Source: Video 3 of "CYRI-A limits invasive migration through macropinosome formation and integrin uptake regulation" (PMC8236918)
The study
The authors ask where CYRI-A, a little-studied relative of the RAC1-binding protein CYRI-B, sits in living cells and whether it acts in endocytosis, using internally tagged fluorescent CYRI.

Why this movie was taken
It compares CYRI with other markers in nine titled clips. CYRI is cyan, the partner magenta. COS-7 cells, clips 1-8: clathrin light chain (1, 2; clip 2 is captioned P17-GFP-CYRI-A, but the figure legend suggests CYRI-B), caveolin-1 (3), ARF1 (4), a second wild-type CYRI-A (5), CYRI-A RRDD, altered at two arginines needed for RAC1 binding (6), and the PIP3 reporters GRP1 (7) and Btk (8). Clip 9: HEK293T cell with mScarlet-Lck, a plasma membrane marker; panels left to right appear to be CYRI-A, Lck, merge. Arrowheads in clips 7-9 mark the vesicle followed. Airyscan, 9 s per frame, playback 10 fps; no clock seen. Scale bar 5 µm in clip 1, 3 µm in clip 9.

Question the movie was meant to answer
Does each partner marker appear on the same structures as CYRI, and if so, when relative to it?

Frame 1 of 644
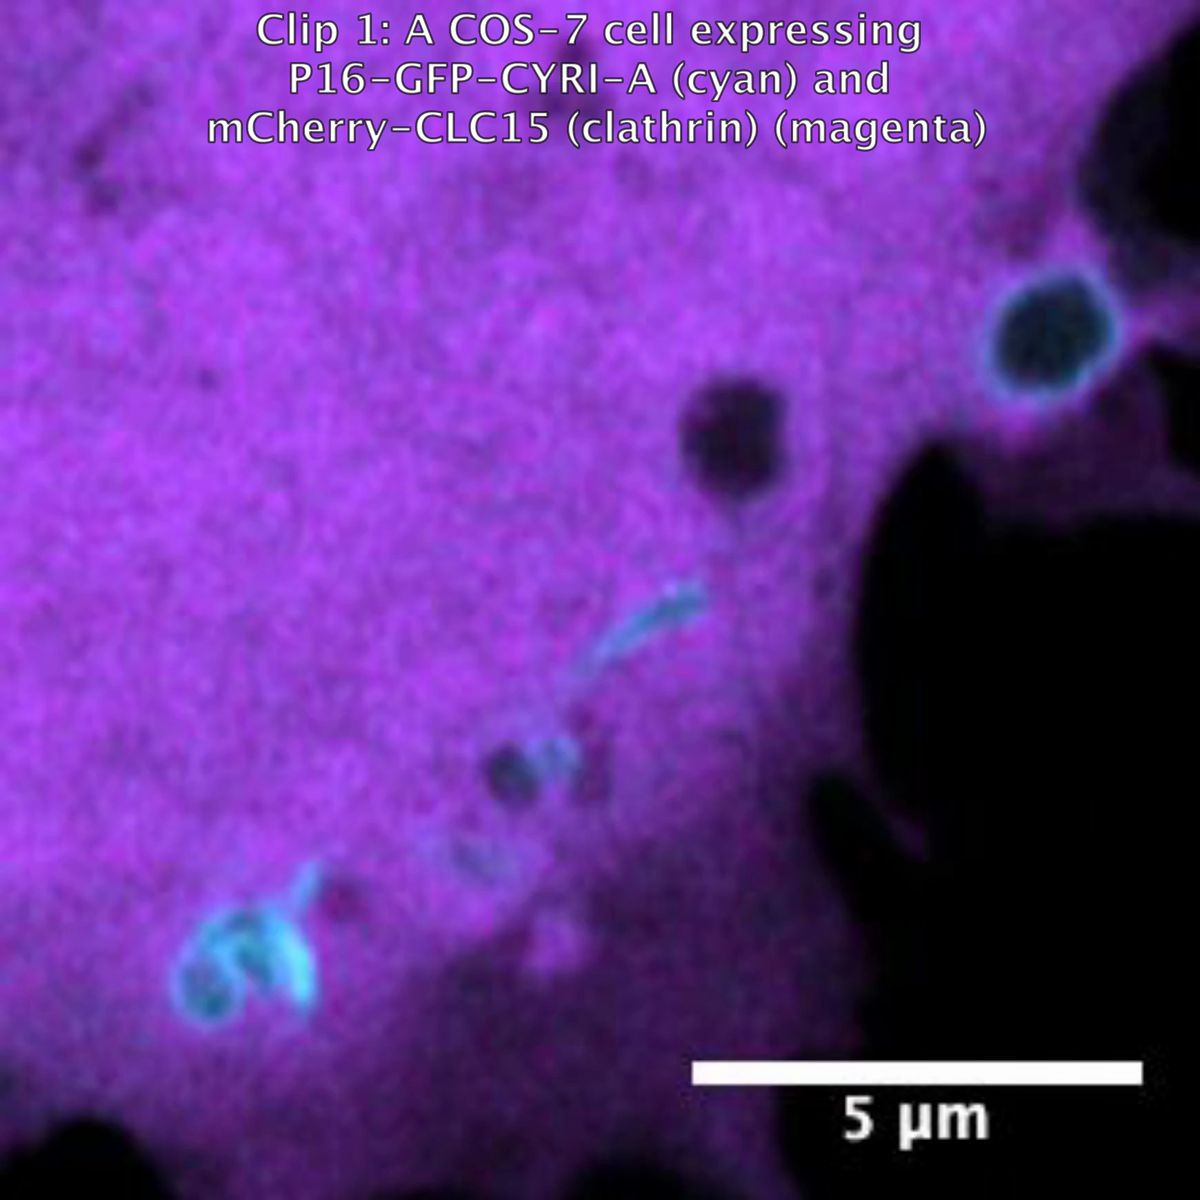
The edge of this COS-7 cell is taking up or handling large compartments whose membranes carry CYRI-A. GFP-CYRI-A outlines a round vesicle about 1.4 µm across beside the cell margin, a thin tubule about 1.5 µm long, and, deeper in, a cluster of small rings with a tubule projecting from it. The vesicle's size and place suggest a macropinosome, probably formed when actin-driven ruffles close around extracellular fluid; clathrin-coated vesicles are usually only about 0.1 µm wide. In other work, active RAC1 drives such ruffles through the Scar/WAVE complex and Arp2/3, and CYRI-B binds RAC1 to restrain that signal. CYRI-A may do likewise on a forming cup, but one frame cannot show whether it arrives before or after sealing.

This clip asks whether clathrin coats these structures. Clathrin light chain fills the cytoplasm as a mostly diffuse pool, with no distinct coat on the CYRI-A rims or tubules, though so bright a pool could hide a weak one. Not every compartment carries CYRI-A: a similar-sized round void nearby excludes the clathrin pool yet has no clear CYRI-A rim. It may be a vacuole at another stage, or a different organelle altogether.

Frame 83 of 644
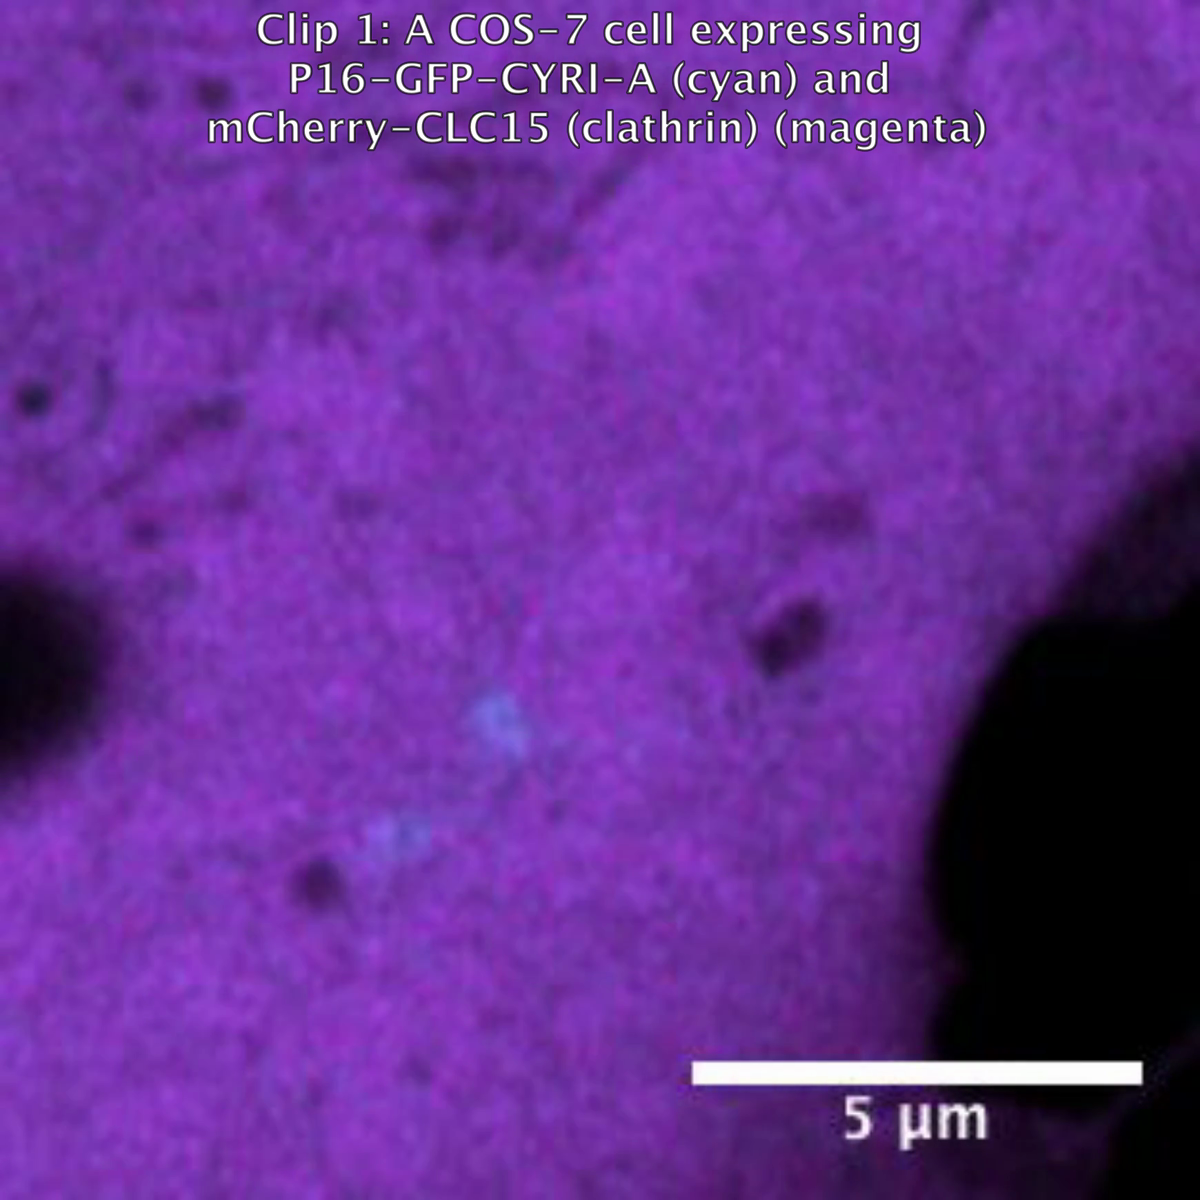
CYRI-A loads onto newly enclosed vesicles and leaves them within about two minutes, while the vesicles themselves stay in view. Within the first minute a fold of cytoplasm at the margin curls around a void, with no CYRI-A on either. By 72 s CYRI-A coats this void, and near 110 s its rim is about three times as bright as the cytosol. The coat has nearly gone by about 160 s, yet the void, about 1 µm wide, remains sharp for at least another 36 s. A second small vesicle near the margin loses its coat in the same way at about 7 minutes, and its void also persists. CYRI-A release explains both losses better than bleaching or focus drift. Loading after apparent enclosure suggests a signal on the closing or closed membrane, perhaps active RAC1, although one plane cannot prove sealing.

Other CYRI-A membranes form a ring with branching tubules that fades, brightens and fades again, so one compartment may load more than once. The tubules may retrieve membrane, but no cargo is labelled. By now only two faint patches remain.

Clathrin light chain stays at cytosolic level around the first vesicle before, during and after its CYRI-A coat, which argues against a clathrin-coated route.

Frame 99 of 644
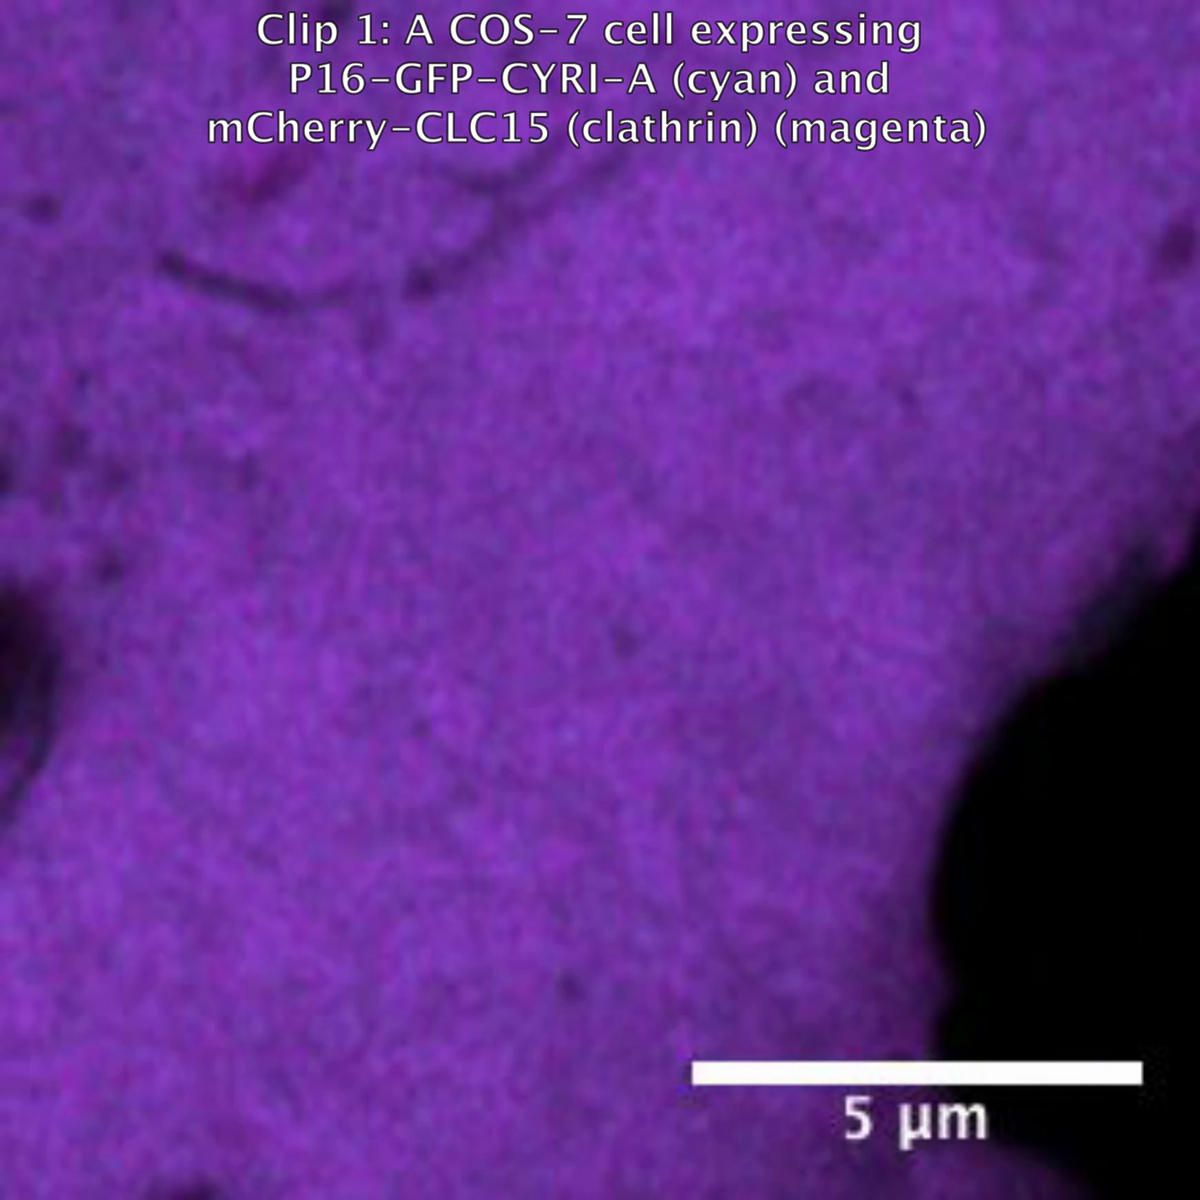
CYRI-A makes one more brief appearance on these compartments and is then lost. Within about 27 s the two faint patches brighten into small, angular, ring-like profiles, one beside a void that lacks a CYRI-A rim. About 18 s later they have almost vanished, leaving a faint speck and then only the diffuse pool. Rapid release into the cytosol would fit the earlier cycles. However, the neighbouring voids disappear from view over the same 18 s, so movement out of the focal plane may account for part of this loss.

Clathrin light chain stays diffuse as CYRI-A rises and falls, with no coat before, during or after, so this last round also gives no sign of a clathrin-coated intermediate.

Deeper in the cell, a curved thread about 5 µm long excludes the clathrin pool and carries no CYRI-A. It is probably a mitochondrion, so some of the smaller CYRI-A-negative voids may be unrelated organelles rather than older macropinosomes.

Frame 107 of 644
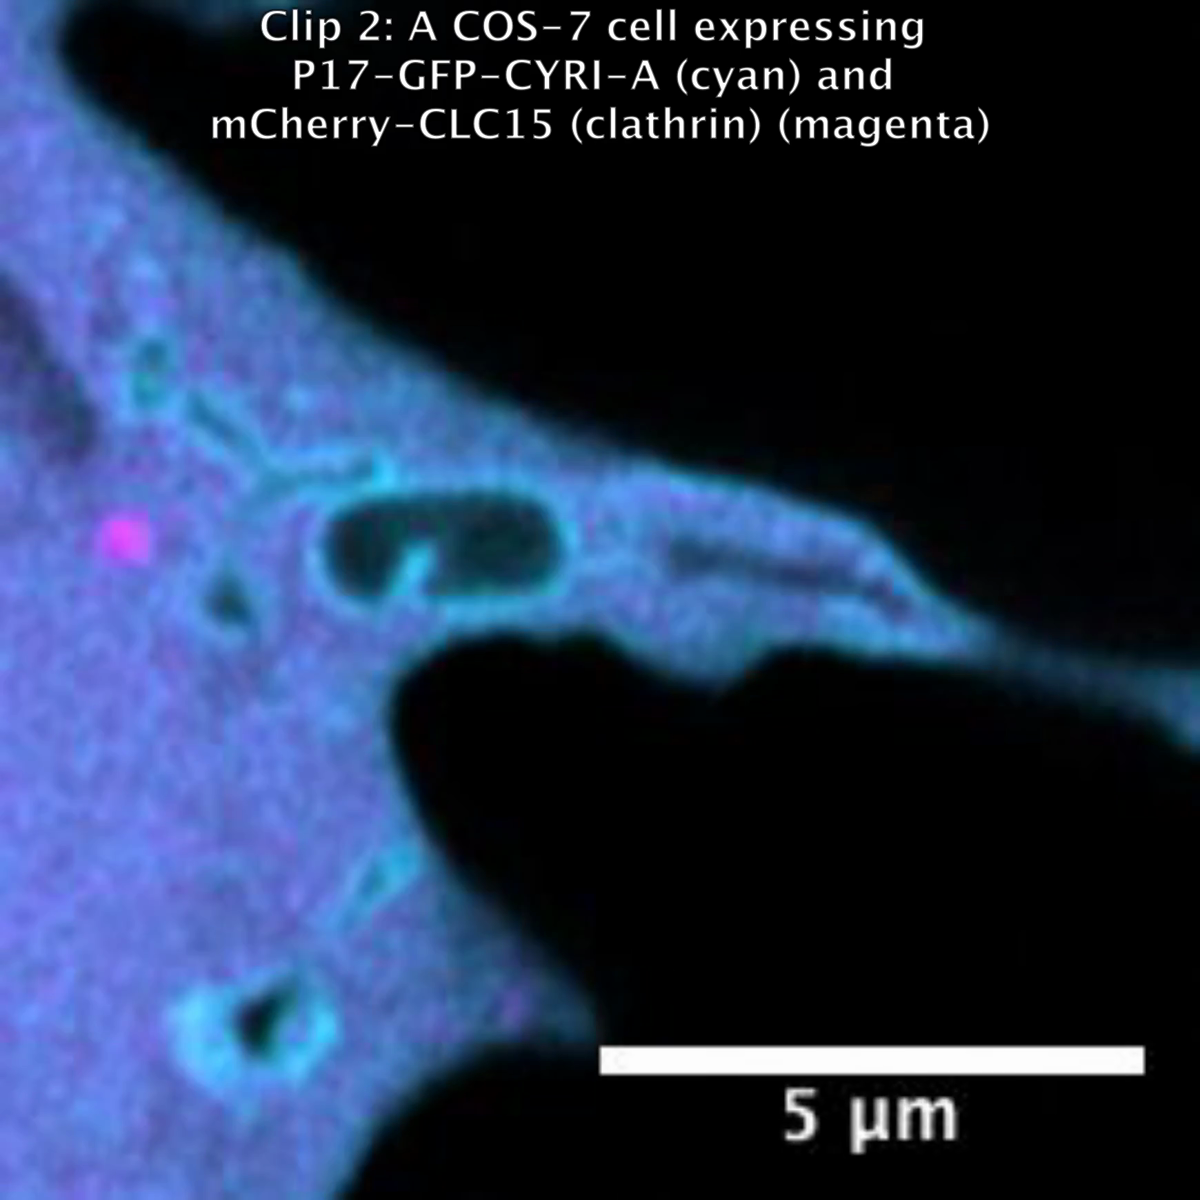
In this second COS-7 cell, CYRI marks several large compartments and the tubules between them; the caption says CYRI-A, but the legend suggests CYRI-B, so this may be the paralogue. CYRI rims an elongated vesicle about 2.3 by 1.1 µm at the base of a cell extension, probably a macropinosome. A short CYRI-positive strip enters its lumen, perhaps an infolding or the remnant of two vesicles fusing. A CYRI-lined tubule roughly 2 µm long runs beside it toward a smaller ring. Near the margin, a thick CYRI collar surrounds a small void, possibly a folded cup or a vesicle cut obliquely. CYRI also follows parts of the cell edge, consistent with some plasma-membrane binding.

Clathrin light chain is again mostly diffuse, but one bright spot about 0.5 µm wide carries no CYRI. It is too large for a single coated pit, so perhaps an endosomal cluster or aggregate. No CYRI rim shows a matching coat, which supports clip 1, though this first view cannot give timing.

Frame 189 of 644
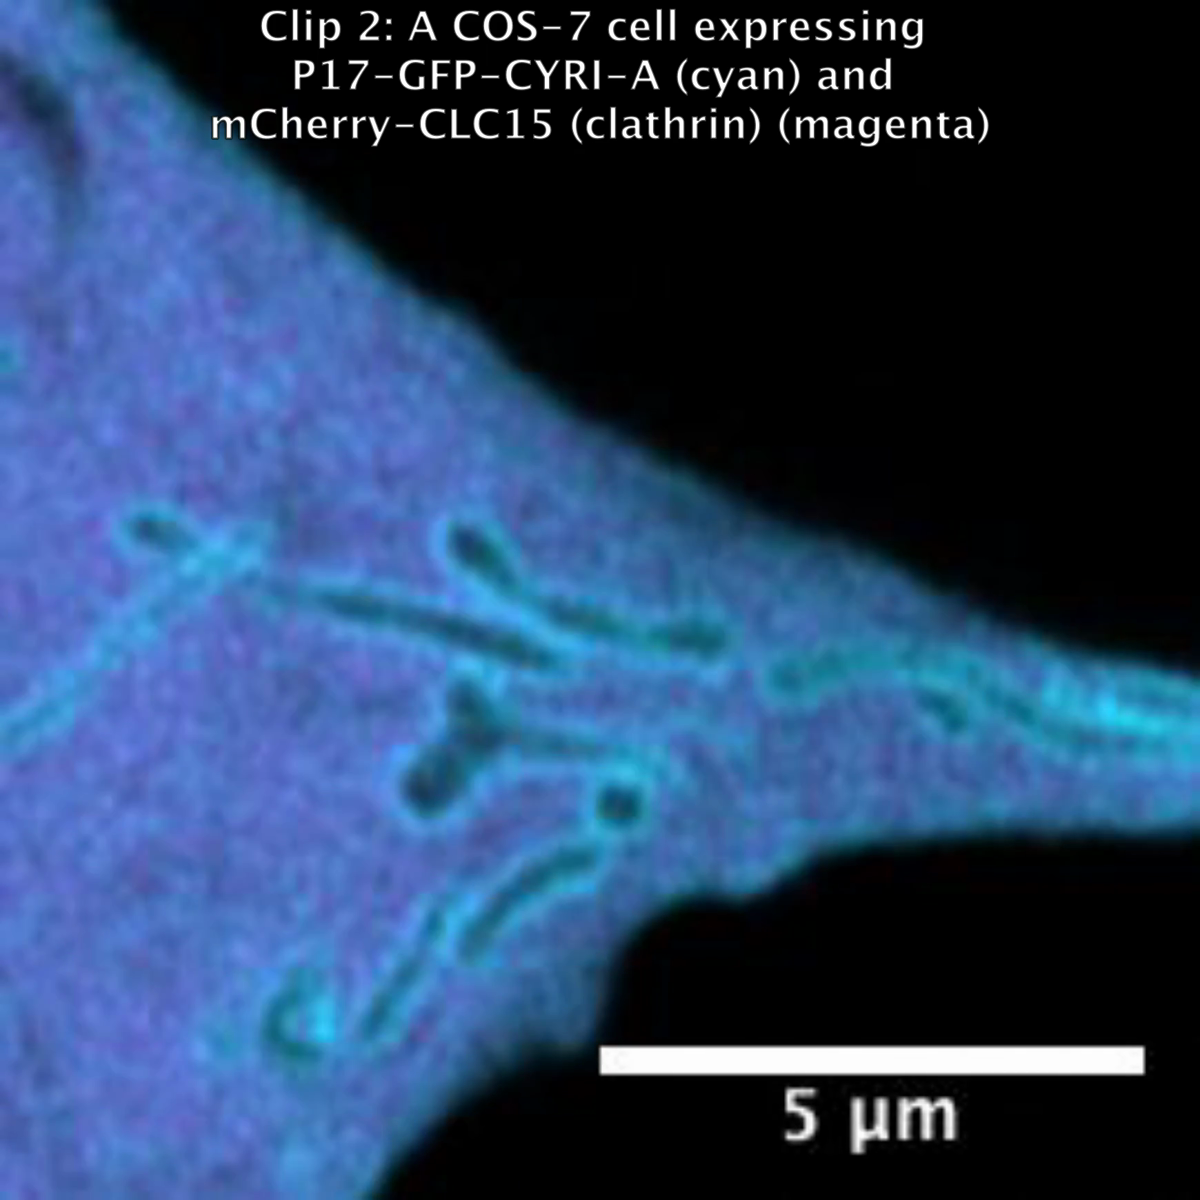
CYRI-lined membranes are remodelled twice here, first as the cell edge ruffles and later as a sac gives rise to tubules. Between about 36 and 54 s the large CYRI-rimmed vesicle gives way to a narrow CYRI-lined tubule at its site, as if it had emptied or flattened, although movement out of focus could contribute. By about four minutes thin sheets spread around a gap, which closes soon after. RAC1- and Arp2/3-driven ruffling probably does this, but no vesicle is seen forming from the gap. Few CYRI structures remain in the broadened extension at six minutes.

From about nine minutes CYRI outlines a broad, shallow sac over 2 µm across, with tubules leaving its corners. Over the next three minutes the sac narrows as tubules 2–4 µm long spread from and around it, so its membrane is probably being drawn into them. The sac may be a flattened macropinosome or a deep surface infolding; one plane cannot show whether it opens outside. The collared body near the margin changes shape but keeps CYRI throughout, so CYRI is not always released quickly.

Small clathrin spots pass near CYRI-lined membranes, but none coats a rim or tubule, further evidence against a clathrin-coated route.

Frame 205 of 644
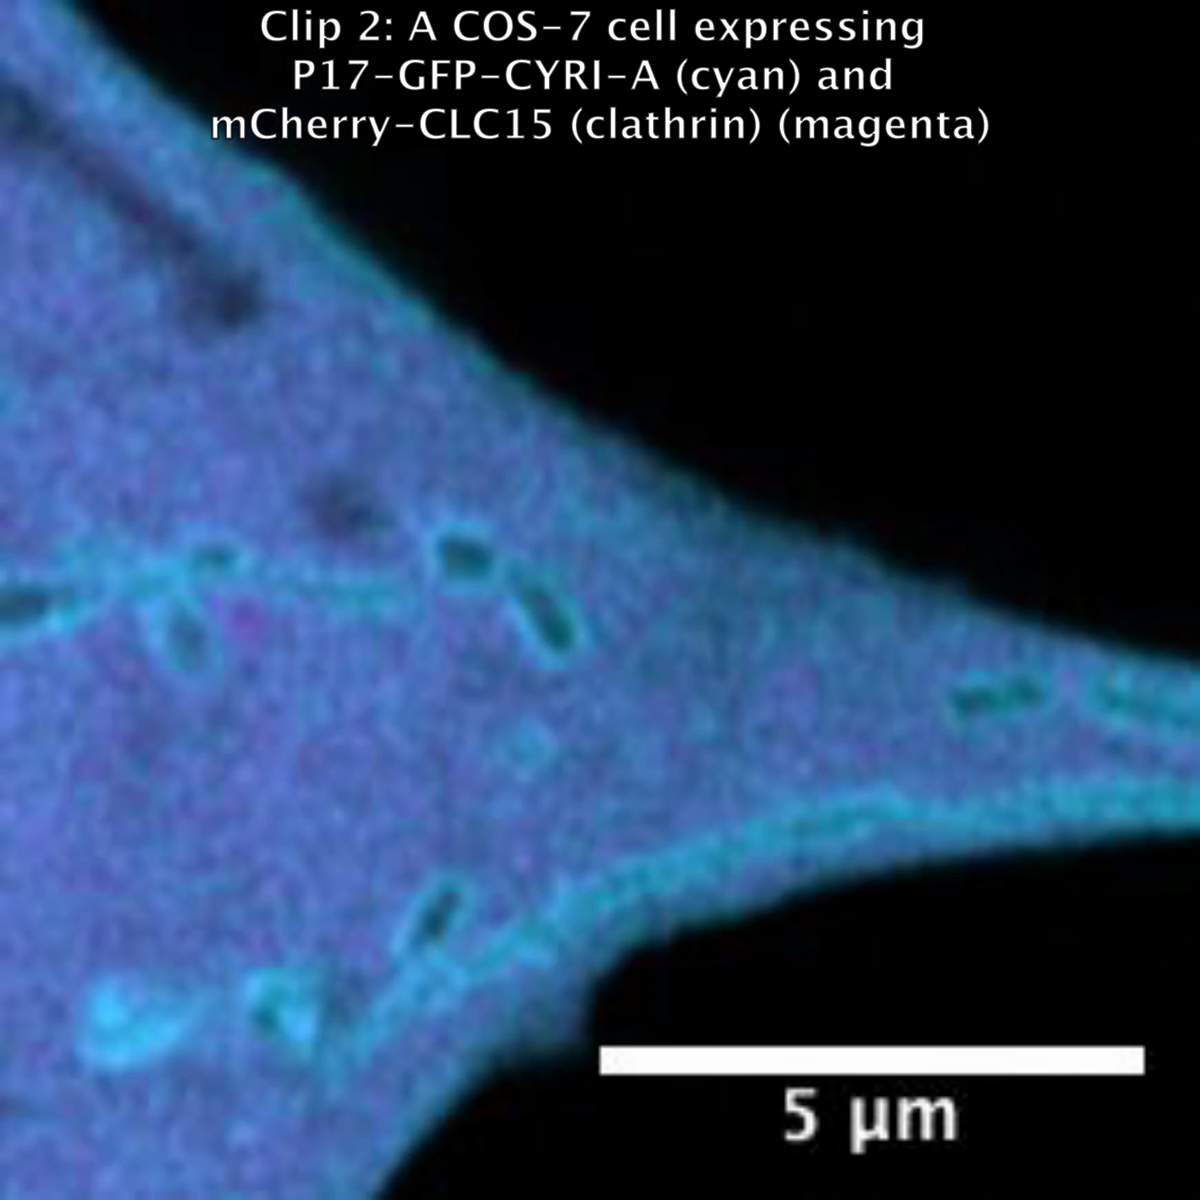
Part of the tubule network now breaks down into short vesicle-like pieces, most of which keep CYRI on their membranes. Over about 2.4 minutes, the branched, wide-lumened compartment gives way first to several separate profiles and then to one small oval and a faint patch. Next, the tubule nearer the upper margin becomes beaded and ends as two bodies under 1 µm long, while the one in the extension's neck shortens. A long tubule deeper in stays largely whole, so the break-up is local. Scission would fit, but tubules dipping out of focus could also look broken.

CYRI also gathers along a new band, roughly 8 µm long, just inside the lower margin. It appears within about 70 s and persists. Its paired edges suggest a tubule or long surface fold, perhaps the next membrane to be internalised.

A clathrin spot sits beside a CYRI-lined branch at the end, without overlapping its rim, and no coat marks the breaking tubules, so clathrin-driven scission gains no support. A void slipping between tubules also lacks CYRI, showing the label is selective.

